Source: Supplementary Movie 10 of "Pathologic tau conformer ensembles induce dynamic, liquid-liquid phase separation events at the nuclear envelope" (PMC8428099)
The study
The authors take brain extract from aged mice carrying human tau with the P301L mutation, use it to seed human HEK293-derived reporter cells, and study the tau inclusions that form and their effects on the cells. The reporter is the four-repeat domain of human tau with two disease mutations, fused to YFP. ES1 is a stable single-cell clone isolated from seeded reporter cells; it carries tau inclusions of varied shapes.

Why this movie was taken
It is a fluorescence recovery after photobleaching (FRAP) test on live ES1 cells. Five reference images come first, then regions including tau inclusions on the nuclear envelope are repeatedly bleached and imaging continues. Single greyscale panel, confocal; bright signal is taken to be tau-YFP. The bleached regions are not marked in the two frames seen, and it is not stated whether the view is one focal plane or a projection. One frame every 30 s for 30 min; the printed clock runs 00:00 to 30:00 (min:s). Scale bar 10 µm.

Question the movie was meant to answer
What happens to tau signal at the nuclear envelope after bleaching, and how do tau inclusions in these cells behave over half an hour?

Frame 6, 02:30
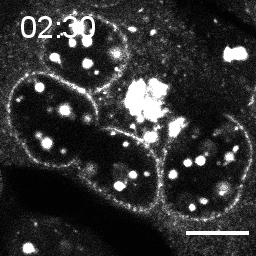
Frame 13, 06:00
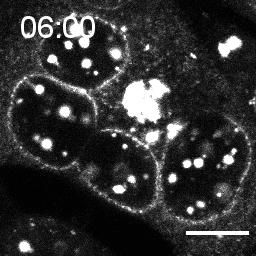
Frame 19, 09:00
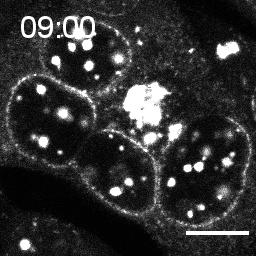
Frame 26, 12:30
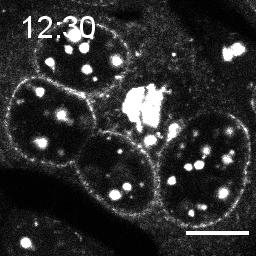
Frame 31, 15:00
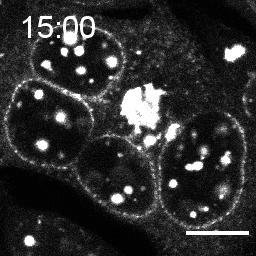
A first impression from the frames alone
The gap with less cytoplasm next to it regains at least as much line signal as the gap facing open cytoplasm. Seen: after 02:30 both gaps are almost empty. The border between the touching nuclei becomes a faint but continuous line (my notes put it at about an eighth of pre-bleach at 20:30 and a fifth at 24:30). The third nucleus's gap holds only specks, although the cytoplasm beside it regains most of its contrast. If supply of mobile tau limited recovery, the third nucleus's gap should lead. Inference: either rim tau is not supply-limited and barely exchanges, or the faint line is not rim tau but refilled cytoplasm squeezed between two envelopes. Either reading changes how a FRAP curve from a shared border should be interpreted, and weakens my earlier limited-supply caveat. Two stacked envelopes and better focus at 24:30 could also raise the line.

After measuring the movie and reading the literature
Bleached tau rims regain little at either border
In one cell cluster with two bleached nuclear borders, both regain well under a fifth of their tau signal in half an hour; the border between touching nuclei ties with the open one at first and leads later, but cytoplasm trapped between the two envelopes could produce that lead.

One movie offers one border of each kind, so nothing here extends beyond these two borders. The test that would settle the cause, a second-colour envelope marker with an inert cytoplasmic dye, cannot be run, and one test I could run came out against my first reading.

The movie shows nuclei outlined by tau-YFP. At 02:30 two stretches are bleached: the border between the left and lower middle nuclei, and the top of the right nucleus facing cytoplasm. The first reader saw a line return at the shared border and only specks at the free one.

I straightened both borders, averaged short windows and fitted rim and background separately. The shared line is real, rising at mid-gap from 2% of pre-bleach to 5.4% (frames 19-26), 9.2% (35-42) and 14-15% (51-61). The free edge is not empty: averaging shows a faint arc of about 6-9% from frame 11, hidden to the eye by refilled cytoplasm.

Up to frame 26 the two tie, with free slightly higher. Later the shared border leads. I had blamed its bright ends moving in. Using the same 10-pixel core at both borders, including the dimmest stretch, the lead survives: 5-8 points at frames 51-61, mixed between 27 and 50. So the reader's 'at least as much' holds late, but not because the free gap stays bare. Fading differs between nuclei and reduces the lead without clearly removing it.

Why the lead? The fit removes cytoplasm at the free edge but cannot remove it from between two envelopes, so the comparison is not like for like. A thin refilled cleft could supply the difference (inference). Against that, the line was about as narrow as a single rim early, and it rises from frame 15 to 44 while open cytoplasm is flat. A slow cleft, a widening cleft, or real rim recovery all remain. Absence of supply limitation is not shown: the bleach cut that cell's upper cytoplasm by about a third.

The paper says nuclear envelope tau was regained within 15 min. Fig. 2c marks the same sites without a curve; Fig. 2d shows the faint border in several planes, so focus is not the main cause up to 15:00. My 5-9% at that time is far from full recovery. No other opened movie has a tau rim bleach. That geometry and normalisation distort FRAP is known, as is its weakness as a test of liquid behaviour. What remains is low recovery at both borders and an unexplained late lead.

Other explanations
These overlap and need not sum to one. 1) Most of the shared line is refilled cytoplasm between two envelopes. For: a fully refilled slab of about 4.6 px (0.7 µm) could give all 65 units at frames 31-34; later widths (sigma 1.9-2.2 px) allow it. Against: width to frame 30 is 1.5-1.8 px after frame 10, near the free rim's 1.2-2.1; continued rise while open cytoplasm is flat, unless the cleft is slow or widening. About 45%. 
2) Shared-border rim tau really recovers more. For: late lead of about 5-8 points in both 10 px cores. Against: tie or slight free lead early; two envelopes in one line; uneven fading; one border of each kind. About 20%, raised from 12% by a check. 
3) Unbleached ends creeping in. For: the shared arc shortens from about 62 to 43 px. Against: lead persists in the dimmest 10 px. About 10% as main cause. 
4) Focus. Fig. 2d shows the missing or dim border in several planes at 02:30 and a faint line in several at 15:00; after 15:00 untested. About 5-10%. 
5) Limited supply. Upper cytoplasm of that cell lost about a third at the bleach (55 to 37), so the pool shrank; position-dependent limitation is not shown or excluded.

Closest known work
Nearest: PMC8428099 (source, opened in passages): same movie and sites, claims recovery within 15 min. New here: a background-separated measurement showing low recovery at both borders and a late, unexplained lead of the shared one. PMC9758202 (opened in passages): classical FRAP probes interaction dynamics rather than phase separation; same caution, other proteins. PMC12709255 (opened in passages): geometry changes FRAP recovery with the same molecular motion; synapses. PMC4446327 (opened in passages): background, fading and normalisation rules for FRAP. PMC12934672 (opened in passages): perinuclear ring tau in a HEK biosensor; FRAP mentioned only for speckle proteins in the passages found. PMC12972399 (opened in passages): ES1 cells, no FRAP passage found. Searches (titles and abstracts only) found no FRAP of borders between touching nuclei.

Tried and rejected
My earlier claim that end intrusion explains most of the late lead: tested and rejected. My earlier statement that free peak brightness exceeds shared through frame 46: wrong at frames 35-38. My earlier 1.3- to 2.7-fold late lead: corrected to about 1.9- to 2.9-fold in wide-core area and 1.5- to 2.3-fold in fraction over frames 39-61. Raw comparison of the gaps: rejected, backgrounds differ. Fixed paths: the free path drifted, so paths were refined. Real-image cytoplasm null: noisy (-21 to 44). Radial fading estimates are rough. Pre-bleach shared ridge averages about 233 of 255, so clipping may make shared recovery look too high.

